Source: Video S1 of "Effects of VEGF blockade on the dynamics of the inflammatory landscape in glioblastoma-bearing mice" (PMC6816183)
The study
The authors graft GL261 mouse glioblastoma cells into the cortex of reporter mice, image the living brain through a cranial window by two-photon microscopy, and test how the anti-VEGF antibody bevacizumab affects innate immune cells.

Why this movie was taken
It is the untreated condition, 28 days after grafting; a companion movie shows a bevacizumab-treated mouse. The mouse is anaesthetised and triple transgenic (Thy1-CFP//LysM-EGFP//CD11c-EYFP). Red: DsRed tumour cells. Green: LysM-EGFP, in peripheral myelomonocytic cells (neutrophils, monocytes and their progeny). Yellow: CD11c-EYFP, in a subset of microglia and in dendritic cells. Cyan: CFP in some neurons. Magenta: blood vessels, labelled by intravenous quantum dots. Single panel, no printed clock or scale bar. Timing is not stated for this file; its frame count would fit the paper's fast recordings (one image every 5 s for 20 min, 150 to 180 µm below the dura), but this is unconfirmed.

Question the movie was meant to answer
How do LysM-EGFP cells behave in relation to the blood vessels in an untreated tumour?

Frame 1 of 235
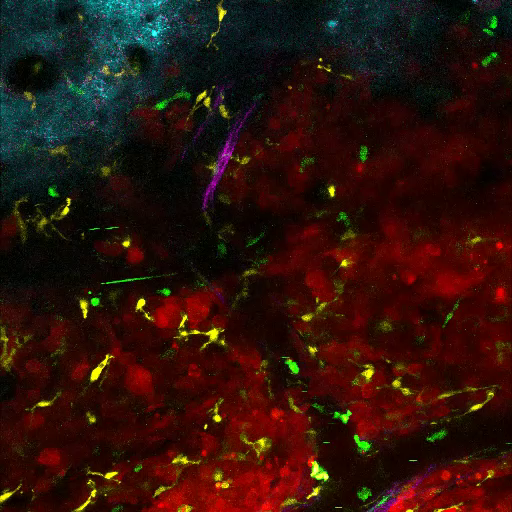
This is a living glioblastoma and the immune cells that supply and patrol it. GL261 cells, marked by DsRed, have grown into a dense mass, while CFP-labelled neuronal processes persist only in one corner, so the field spans the tumour's edge with cortex. CD11c-EYFP cells, microglia or dendritic cells, are scattered through the tumour; some are branched, others compact or stretched along the borders of dark channels.

LysM-EGFP neutrophils and monocytes come from the blood. In inflamed vessels generally, such cells slow, roll, adhere and crawl on activated endothelium before some cross into tissue. Tumour VEGF can make vessels wide, leaky and irregularly perfused, which alters that traffic. This untreated recording asks how the cells use these vessels, as the baseline for VEGF blockade.

Traffic is already under way. Within the dark channels, thin EGFP streaks and short dashes are probably blood-borne cells passing too fast for the scanning laser to draw their shape. Beside them, rounded or lobed EGFP cells are sharply resolved, so they are slow or arrested, perhaps on the vessel wall. Quantum dots mark only a few vessel segments, so calling the dark channels lumens rests mainly on those streaks. Other EGFP cells lie among tumour cells and may have already extravasated.

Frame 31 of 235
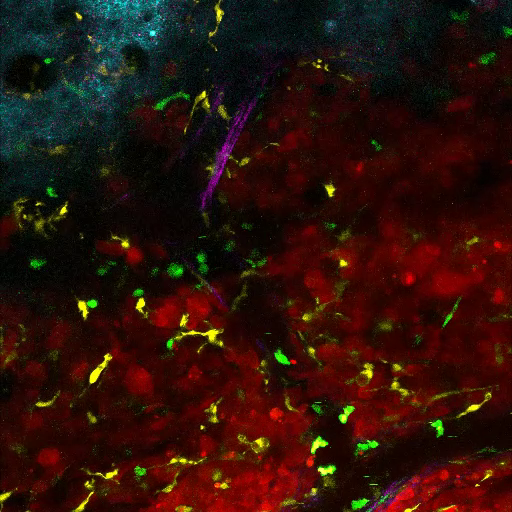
The vessels deliver LysM-EGFP cells in repeated slow pulses as well as fast transit. Rounded EGFP cells fill the channel beside the cortex for an image or two near frame 5, near frame 25 and at the end, while streaks cross in between. They are slow enough to be resolved, so they may be rolling, or flow may have dropped. In the middle pulse they line up deeper in the tumour first and then along this channel, so the two segments are probably one path. Short rows also come and go several times in the lower tumour, apparently in two small vessels. All this supports reading the channels as perfused lumens.

Slower cells keep to the borders. In the cortical channel one rounded cell creeps steadily in the direction the pulse took, about three body lengths, which fits wall crawling. Beside the wide lower channel, cells change shape and shift by about a body length or less while dashes pass. One elongated cell in the central channel creeps a short way with a DsRed fragment at one end, perhaps tumour debris it holds.

Among the tumour cells, another EGFP cell moves up to a branched CD11c-EYFP cell and stays against its process. CD11c cells mostly hold position.

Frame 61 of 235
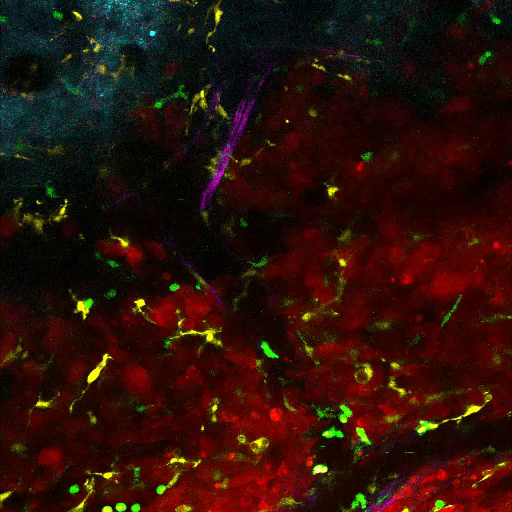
The tumour vessels keep switching between slow and fast passage of LysM-EGFP cells. Most rounded cells filling the channel beside the cortex are gone by the next image, so they were in transit rather than arrested. Brief pulses then alternate with long streaks, and rounded cells several times appear in the deeper row just before they reach this channel. Flow along that path therefore probably slows and recovers repeatedly.

In the lower tumour short groups keep passing, and near frame 53 one cell stops in a small vessel. It holds to the end while others reach it and leave, so it has probably adhered without sealing the lumen. A string of rounded cells then appears in a second small vessel nearby.

Crawling continues. The cell in the cortical channel adds about three body lengths in the same direction. The elongated cell in the central channel first stays nearly still, then stretches and advances about a body length while dashes pass. Its DsRed fragment trails and falls behind, so it was probably never firmly held or engulfed.

Another EGFP cell creeps along the wide channel's border and ends touching the tip of an elongated CD11c-EYFP cell, whose process has extended toward it. The earlier contact on the branched CD11c cell lasts most of the interval, then its EGFP partner fades, perhaps leaving the focal plane.

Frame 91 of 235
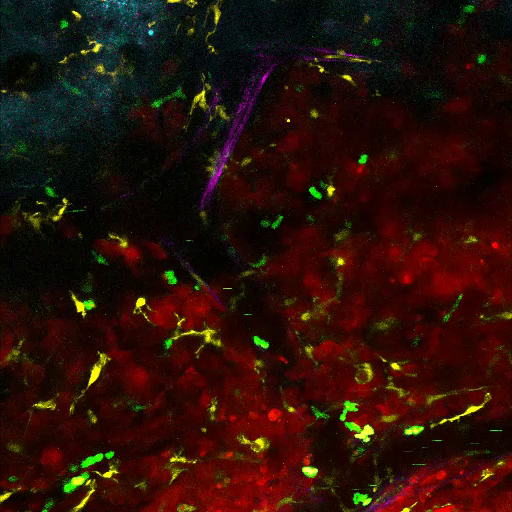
An arrested LysM-EGFP cell now holds up traffic in a small vessel of the lower tumour. The cell that stopped there earlier stays in place through the whole interval. Cells arrive behind it, and some move past, but by the end they stack into a tightly packed oblique train. This is what partial plugging by an adherent leukocyte would produce; in brain capillaries leukocyte plugging is known to contribute to stalled flow (PMC8962364). The row in the neighbouring vessel disperses at once.

Resolved cells pass through the channel beside the cortex early and again late, usually with or just after cells in the deeper row. The steady crawler there becomes hard to follow where it passes a CD11c-EYFP cell. A second cell creeps about a body length in the opposite direction and then turns back. A cell carried passively would not do this, whereas crawling with or against flow is known for patrolling monocytes (PMC5742122).

The elongated cell in the central channel bends, shortens and stretches with little net advance, so it is probably adherent and probing. Its former DsRed fragment stays put. Beside the wide channel, crawling cells draw together into a touching chain, perhaps at a shared adhesive site.

The EGFP cell at the elongated CD11c cell's tip ends slightly separated from it. The faded partner on the branched CD11c cell brightens again in place, supporting a focal shift.

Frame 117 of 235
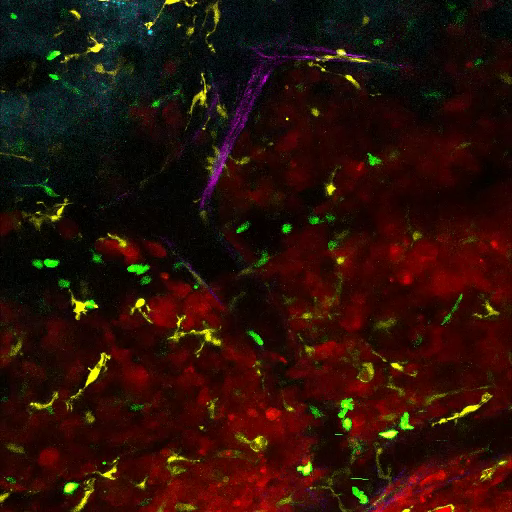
Delivery of LysM-EGFP cells to the lower tumour pauses and then resumes at the same arrest point. The packed train breaks up early, its long-arrested cell leaves too, and one more group runs through before the small vessel stands empty near frame 100. Pulses return from about frame 105. Then a new cell stops almost exactly where the first one did and is alone there at the end, which suggests a narrow or adhesive spot.

The channel beside the cortex fills with rounded cells near frames 96 and 108 and again at the end. Cells also appear in the deeper row around these times, as expected if the two lie along one path. The lower vessel keeps no fixed timing with them, so local changes in flow are likelier than one shared upstream cause. Two EGFP cells meanwhile creep along the cortical channel in the direction of passage, two to three body lengths each; the leader is probably the earlier crawler.

The touching chain beside the wide channel breaks up: one member crawls steadily, a body length or more, toward its lobed neighbour. The elongated cell in the central channel still reshapes nearly in place.

The partner on the branched CD11c-EYFP cell fades and is not recovered, through departure or a depth change. Near the cortical channel, another EGFP cell remains against a CD11c cell that spreads processes around it.

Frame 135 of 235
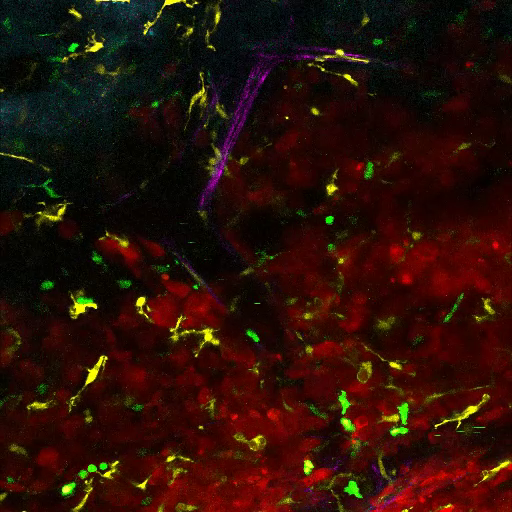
The lower-tumour vessel keeps pulsing past an arrested LysM-EGFP cell. Several groups reach the resident cell, crowd against it and clear within an image or two, ending with small, evenly spaced spherical cells lined up beside it. The resident therefore probably narrows the lumen without sealing it. The cortical channel and the deeper row follow another rhythm: their rows mostly clear early, a long streak shows fast flow near frame 127, and rounded cells fill the cortical channel again for a single image near frame 130. This mismatch favours local control of flow in each path.

Two rounded EGFP cells continue along the cortical channel and creep steadily in the same direction, about two body lengths, while others pass. This fits wall crawling, since free rolling would normally be far faster.

Beside the wide channel, the crawling cell reaches its lobed neighbour, which stretches lengthwise. DsRed tumour signal now spreads over part of that channel although dashes keep crossing, so a slow change of imaged depth is likelier than closure of the vessel. The central-channel cell still holds its place. Near the cortical channel, the EGFP cell flattens against its CD11c-EYFP partner, whose process lengthens alongside, so this contact is stable; its function remains unknown.

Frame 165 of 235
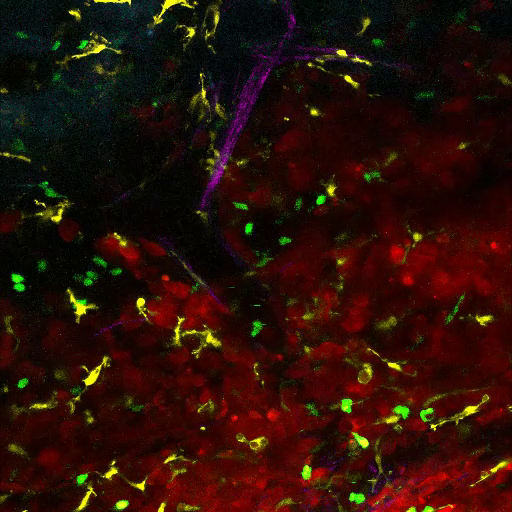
The cortical channel now carries crawling and slow passage together. The two EGFP cells creeping along it keep matched, steady speeds and add about three body lengths, while a third beside them hardly moves, strengthening the case for wall crawling. From the middle of the interval other cells gather around them, and a newcomer ends touching the leading crawler. Slower flow or capture by adherent cells could explain this. The row deeper in the tumour refills over a similar period, as expected if it lies on the same path.

The lower-tumour vessel behaves independently. More cells crowd around its resident, which then leaves with a burst of them near frame 146, and the vessel stands empty before a few new cells appear. Rising pressure behind the crowd or weakened adhesion could have freed it; the movie cannot separate these.

Beside the wide channel, the former neighbours separate. One EGFP cell crawls to the tip of the elongated CD11c-EYFP cell and stays close, renewing an earlier type of encounter. The central-channel cell rounds up almost in place, and the contact near the cortical channel persists.

Quantum dots reveal a thin extra vessel segment, through either new perfusion or a slight focal shift.

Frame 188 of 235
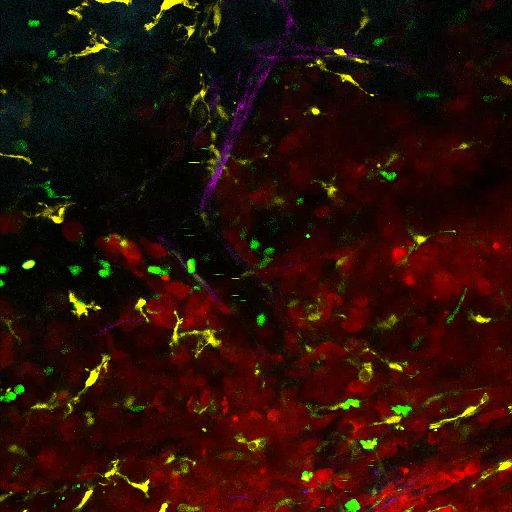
The cortical channel delivers LysM-EGFP cells in repeated pulses while its crawlers stay behind. Rounded cells are strung through it near frame 170; near frame 177 several bunch beside the quantum-dot-marked border of the central channel and others lie farther along, as a long streak crosses nearby. Each group is mostly gone within a few frames, and a new row spans the channel at the end. Through all of them the leading crawlers creep to the edge of the field, a follower advances about a body length, and the stationary cell holds, so adhesion survives changing flow. In the deeper row some cells now stay from image to image, so its persistence when the cortical channel clears probably reflects adhesion there rather than a separate supply. The lower tumour is quieter: a few groups pass early, and one cell holds in the second small vessel before leaving.

Beside the wide channel, the EGFP cell at the elongated CD11c-EYFP cell's tip stays for most of the interval, then fades from view; whether it detached or changed depth is unclear. Its lobed neighbour stays put, and another EGFP cell stretches along a CD11c process. The central-channel cell rounds further without leaving. Near the cortical channel, the EGFP partner is less visible by the end.

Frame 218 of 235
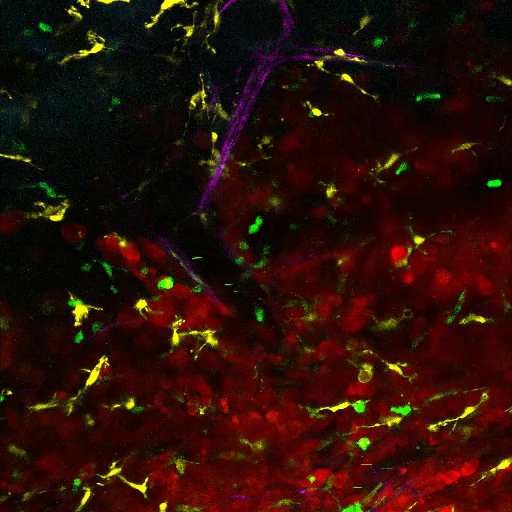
The cortical channel loses its pulse as LysM-EGFP cells bunch in the deeper row. In earlier pulses cells reached the deeper row first, so this bunch is probably the next delivery rather than the same cells moving on. Long streaks then cross the deeper row and the cortical channel in one image, showing fast flow along the shared path.

One bright cell in the deeper row creeps two to three body lengths toward the dark channel, holds for several images as a wall crawler might, and is gone in the next. So abrupt a loss fits release into flow. At almost the same time another bright cell stops beside the tumour in the cortical channel. In the lower tumour a single cell holds briefly, then leaves.

Two other EGFP cells gather near the thin quantum-dot segment, both creeping toward the branched CD11c-EYFP cell beside the cortical channel. That cell's own EGFP partner is clearly visible again, so its dimming was probably a focal change. The central-channel cell lengthens again without leaving, so rounding did not precede detachment.

Beside the wide channel, an EGFP cell shifts slightly and stays at the tip of a CD11c cell that lengthens with it.

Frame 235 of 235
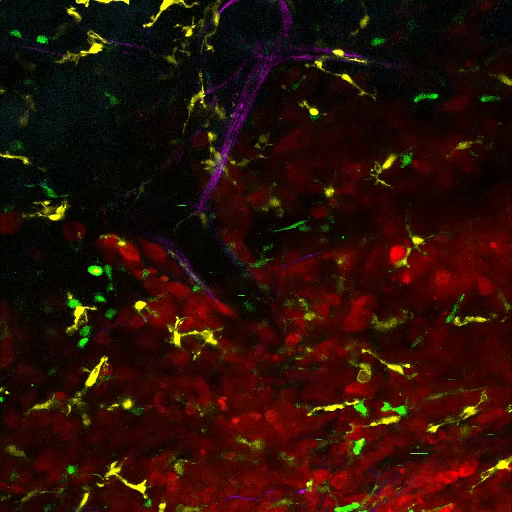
The cortical channel lets go of an arrested LysM-EGFP cell while the central channel's long resident fades from view. The bright cell beside the tumour creeps about two body lengths in the direction of passage as a pulse of rounded cells goes by, then is gone from one image to the next as a streak crosses farther along. Release into flow fits this well. The central-channel cell instead dims step by step near its usual place and leaves only a faint patch, while dashes still cross, so a change of depth is likelier than detachment. In the deeper row rounded cells appear for only an image or two at a time, so they are probably passing cells, and two slanted, drawn-out cells suggest intermediate speed.

The two cells creeping near the thin quantum-dot segment reach the branched CD11c-EYFP cell, whose lengthened process meets the leader, and further rounded cells join them at the end. Beside the wide channel, one EGFP cell remains at the tip of its CD11c partner, and its lobed neighbour spreads and reshapes as dashes pass.

In this untreated tumour, then, LysM-EGFP cells pass quickly, arrive in pulses, or linger and crawl along vessels. No crossing of a vessel wall was clearly resolved, so the recording does not establish extravasation.

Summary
This glioblastoma edge is served by vessels that carry LysM-EGFP myelomonocytic cells at very different speeds. The file repeats every fifth image, so its 235 frames hold 188 distinct images; at 5 s each (unconfirmed) the movie lasts about 16 min. Fast cells draw only streaks or dashes (frame 1), while slower ones arrive in pulses: in the lower tumour near frames 61 (4 min) and 135 (9 min), and in the cortical channel near frames 31 (2 min) and 188 (12.5 min). Pulses run from the deeper row into the cortical channel but keep no fixed timing with the lower-tumour vessel. There, cells twice arrested at the same spot (frames 53 to about 92 and 115 to 145) while others queued and squeezed past. Local flow changes and partial plugging therefore probably explain the pulses better than one shared upstream control.

Other cells adhere, reshape and creep. The central-channel cell stayed for most of the recording, then dimmed in place between frames 218 and 235. EGFP cells repeatedly met CD11c-EYFP cells, which mostly held position while moving their processes. The neuronal CFP signal falls to about a fifth as new CD11c cells and vessel segments appear and tumour signal covers much of the wide channel, although dashes still cross it. This suggests slow depth drift, perhaps with some CFP bleaching, so gradual appearances and losses need not be biological.

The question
In the untreated tumour, LysM-EGFP cells use vessels in three ways: rapid transit, slow passage in pulses, and lingering or crawling, probably on the wall. Frames 1 and 188 show dashes and resolved cells together, frames 61 and 135 show pulsed cells, and frames 1 to 188 show steady crawling along the cortical channel while others pass. The leading crawler, probably one cell throughout, covers a body length in about eight distinct images. If images are 5 s apart and the cell is 10 µm long, that is roughly 15 µm/min, close to reported patrolling speeds in small vessels (PMC5742122).

The movie answers the question partly. It shows these behaviours clearly, and the direction of slow passage in two paths, but not whether crawlers lie inside or outside the endothelium. It establishes no extravasation or cell identity (neutrophil or monocyte), and alone it says nothing about bevacizumab.

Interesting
1. Some CD11c-EYFP cells form rings around a dim centre, one visible from the start to the end. They may be engulfing an unlabelled or weakly labelled cell or debris, or hold a large vacuole. I am sure of the shape but not the cause. Z-stacks with markers of lysosomes and dying cells would test this.

2. Quantum dots outline both borders of the dark central channel (frames 188 and 235) instead of filling it, whereas in the companion bevacizumab movie they fill the lumens. Here they may stick to endothelium or be taken up by it or by perivascular cells, while the lumen has cleared. Time since injection could explain the difference as well as treatment. I am fairly confident of the outline, less so of the cause. A fresh plasma dextran plus an endothelial label would distinguish these.

3. EGFP cells repeatedly stop at the tips of elongated CD11c cells beside the wide channel (frames 61 and 235). This could be signalling, shared guidance along a vessel, or chance in a crowded place. My confidence in a specific interaction is low. Volumetric tracking against randomised positions, then CD11c-cell depletion, would test it.

